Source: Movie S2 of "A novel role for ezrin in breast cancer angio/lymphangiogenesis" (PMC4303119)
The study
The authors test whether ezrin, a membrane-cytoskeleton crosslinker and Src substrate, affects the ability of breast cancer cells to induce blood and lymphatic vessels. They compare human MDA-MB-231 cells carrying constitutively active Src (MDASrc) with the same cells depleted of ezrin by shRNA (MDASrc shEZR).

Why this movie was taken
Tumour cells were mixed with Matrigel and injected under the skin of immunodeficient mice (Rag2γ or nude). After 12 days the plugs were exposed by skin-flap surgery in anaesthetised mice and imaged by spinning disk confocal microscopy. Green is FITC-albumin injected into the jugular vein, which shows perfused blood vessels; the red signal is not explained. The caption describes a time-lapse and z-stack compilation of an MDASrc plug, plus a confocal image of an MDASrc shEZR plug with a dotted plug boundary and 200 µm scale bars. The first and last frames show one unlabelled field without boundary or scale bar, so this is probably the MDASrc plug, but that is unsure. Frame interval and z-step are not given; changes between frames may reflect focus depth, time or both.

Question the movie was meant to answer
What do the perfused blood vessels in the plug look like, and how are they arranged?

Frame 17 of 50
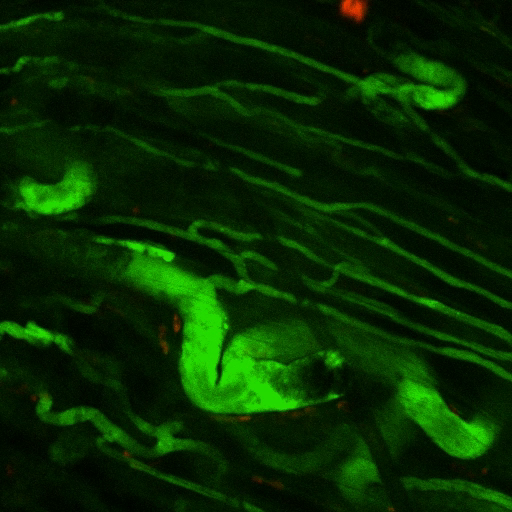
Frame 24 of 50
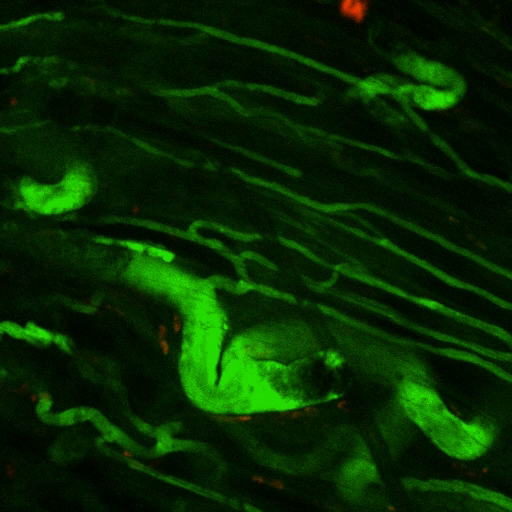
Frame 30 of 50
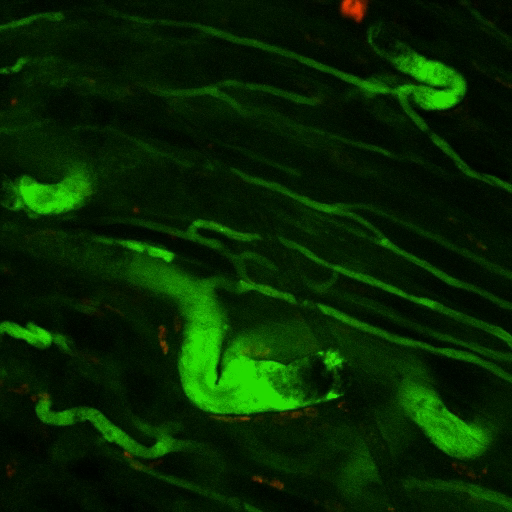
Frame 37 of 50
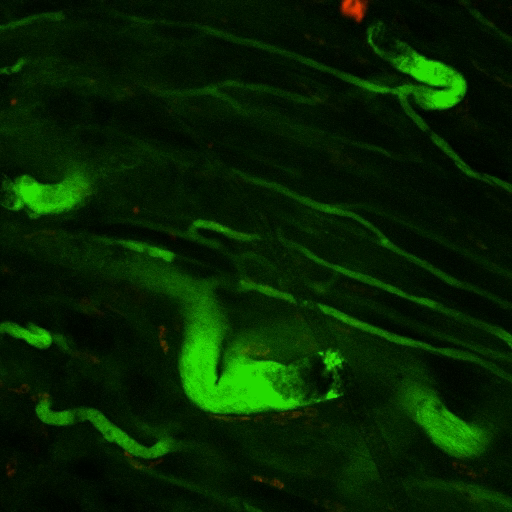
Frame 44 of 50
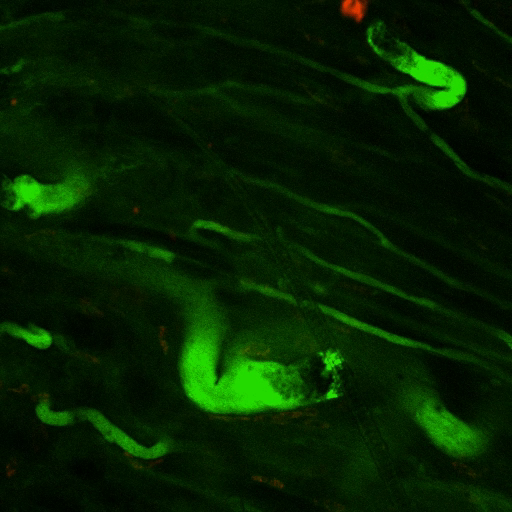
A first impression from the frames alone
Several wide vessels seem to end near the surface in dark-cored, blunt tips: possibly plugged stumps of vessels cut by the skin-flap surgery. Seen: as focus probably approaches the surface, the pouch, the hairpin limb and the curved vessel sharpen while most capillaries dim. Each shows an irregular end with dark contents and a bright albumin rim or clumps. The notes describe these ends one by one and do not link them. Inference: raising the flap could sever vessels running between skin and plug, leaving stumps sealed by red cells and platelets, which would explain why stagnant blood sits at shallow blunt ends. Vessels turning out of the optical section, natural blind-ended tumour vessels and oblique cuts remain possible. If they are stumps, their calibre and stasis partly reflect the preparation and not ezrin or Src.

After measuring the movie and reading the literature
Two wide vessels end near the exposed surface
Two of three wide blood vessels in one mouse tumour-plug movie end near the exposed tissue surface with dark contents and bright edges, which may be clotted stumps left by surgery, but the movie cannot prove the cause.

The cause proposed by the first reader, cutting by the skin-flap surgery, cannot be tested here. There is no image before the flap was raised, no label for clot, no depth scale and no comparable control movie.

What can be seen is narrower than claimed. The movie is a smooth sweep through depth. A fibre that throws only a broad shadow in early frames shows a sharp, ladder-like core in late ones; I take it to be a hair on the exposed surface, which puts the late frames near that surface. Of the three vessels named, two have a dark-cored end there. The pouch has a core about a tenth as bright as adjoining blood, with granular clumps across its mouth. The hairpin limb has a dark core within a bright rim. No lumen is visible beyond either in the last planes. The third, curved vessel has a lobed end close to the image edge and does not belong with them. Two further wide segments visible at frame 50 show no such plug.

The pouch is also not blind at depth by appearance: its upper lobe resumes beyond the hair's shadow. Flow through that link is not shown, because the lobe fluctuates no more than baseline.

A corrected motion test gave mixed results. In frames 1-33 the pouch's blood fluctuated about twice baseline while its speckled plug stayed below it. Near the surface, where most blood pixels are saturated, that difference vanished. The hairpin could not be told from ordinary capillaries, and the curved vessel's body still moved. Most capillaries read as still, so stillness alone proves little.

I still think a cut or torn vessel sealed by clot is the likeliest account of the pouch (60%), less surely the hairpin (45%), and not the curved vessel (25%). Position near the exposed plane, clumps at the mouth and the stated skin-flap method support it. Against it, the stack stops as the tips come into focus, and parts of both structures are sharpest deeper, at frames 32-34. The appearance resembles puncture-wound haemostasis (PMC8445961). Non-flowing tumour vessels also occur without surgery (PMC4757793).

The paper passages read, Figs 3 and 4 and all five supplements do not mention or show these ends. Its vessel counts come from sections, so its ezrin conclusion does not depend on this. Most likely a preparation artefact with familiar biology, seen in one field.

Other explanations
1. Vessel turns out of the optical section or out of the field: pouch 10%, hairpin 30%, curved 55%. FOR: stack stops near best focus; curved end near image edge. AGAINST: end faces keep their lateral position over about 30 planes; turning alone does not give clumps.
2. Natural blind end or thrombosis before surgery: pouch 15%, hairpin 20%, curved 15%. FOR: tumour vessels often lack flow without surgery (PMC4757793); no pre-flap image. AGAINST: ends close to the exposed surface.
3. Local pressure from hair or coverslip stopping the vessel: pouch 12%, hairpin and curved under 5%. FOR: the hair lies on the pouch mouth. AGAINST: no hair at the hairpin.
4. Hair shadow or saturation making a false end: under 5% each. The shadow does break the vessel in deep frames, but the core lies beside it and sharpens late; saturation is absent from cores and <=3% of clump pixels.

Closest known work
NEAREST OPENED: PMC8445961 (passages): mouse jugular puncture wounds closed by platelet pedestals and columns with trapped red cells. Same: granular aggregates at an opening with dark material behind (visual resemblance only). Differs: deliberate injury, large vein, platelets identified.

OPENED: PMC4757793 (passages): human tumour intravital microscopy; about half the vessels carry no flow and imaging through intact skin still gave 53%. Same: asks whether surgery causes non-flow. Differs: finds that non-flow exists without surgery; no plugged stumps in the passages read.

NOT OPENED, search openings only: PMC2394288, PMC10771506, PMC7664321.

LEFT AS NEW: only this example in this published movie; no new biology.

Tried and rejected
Focus peak as proof of a true end: the stack stops there. Hair edge contrast as depth cue: inconsistent between positions; ladder sharpness used instead. Texture correlation as flow test: affected by saturation. First residual test: its high pouch ratio in frames 34-50 (3.1) did not survive gain correction and exclusion of saturated pixels (1.0-1.1), so I dropped stasis near the surface as evidence. Through-flow from pouch to right vessel: not supported (upper lobe 0.8-1.1); only apparent anatomical continuity is kept. Aortic-ring movie: not a control. Eight literature searches found no report of plugged stumps in skin-flap imaging; title/abstract search only.

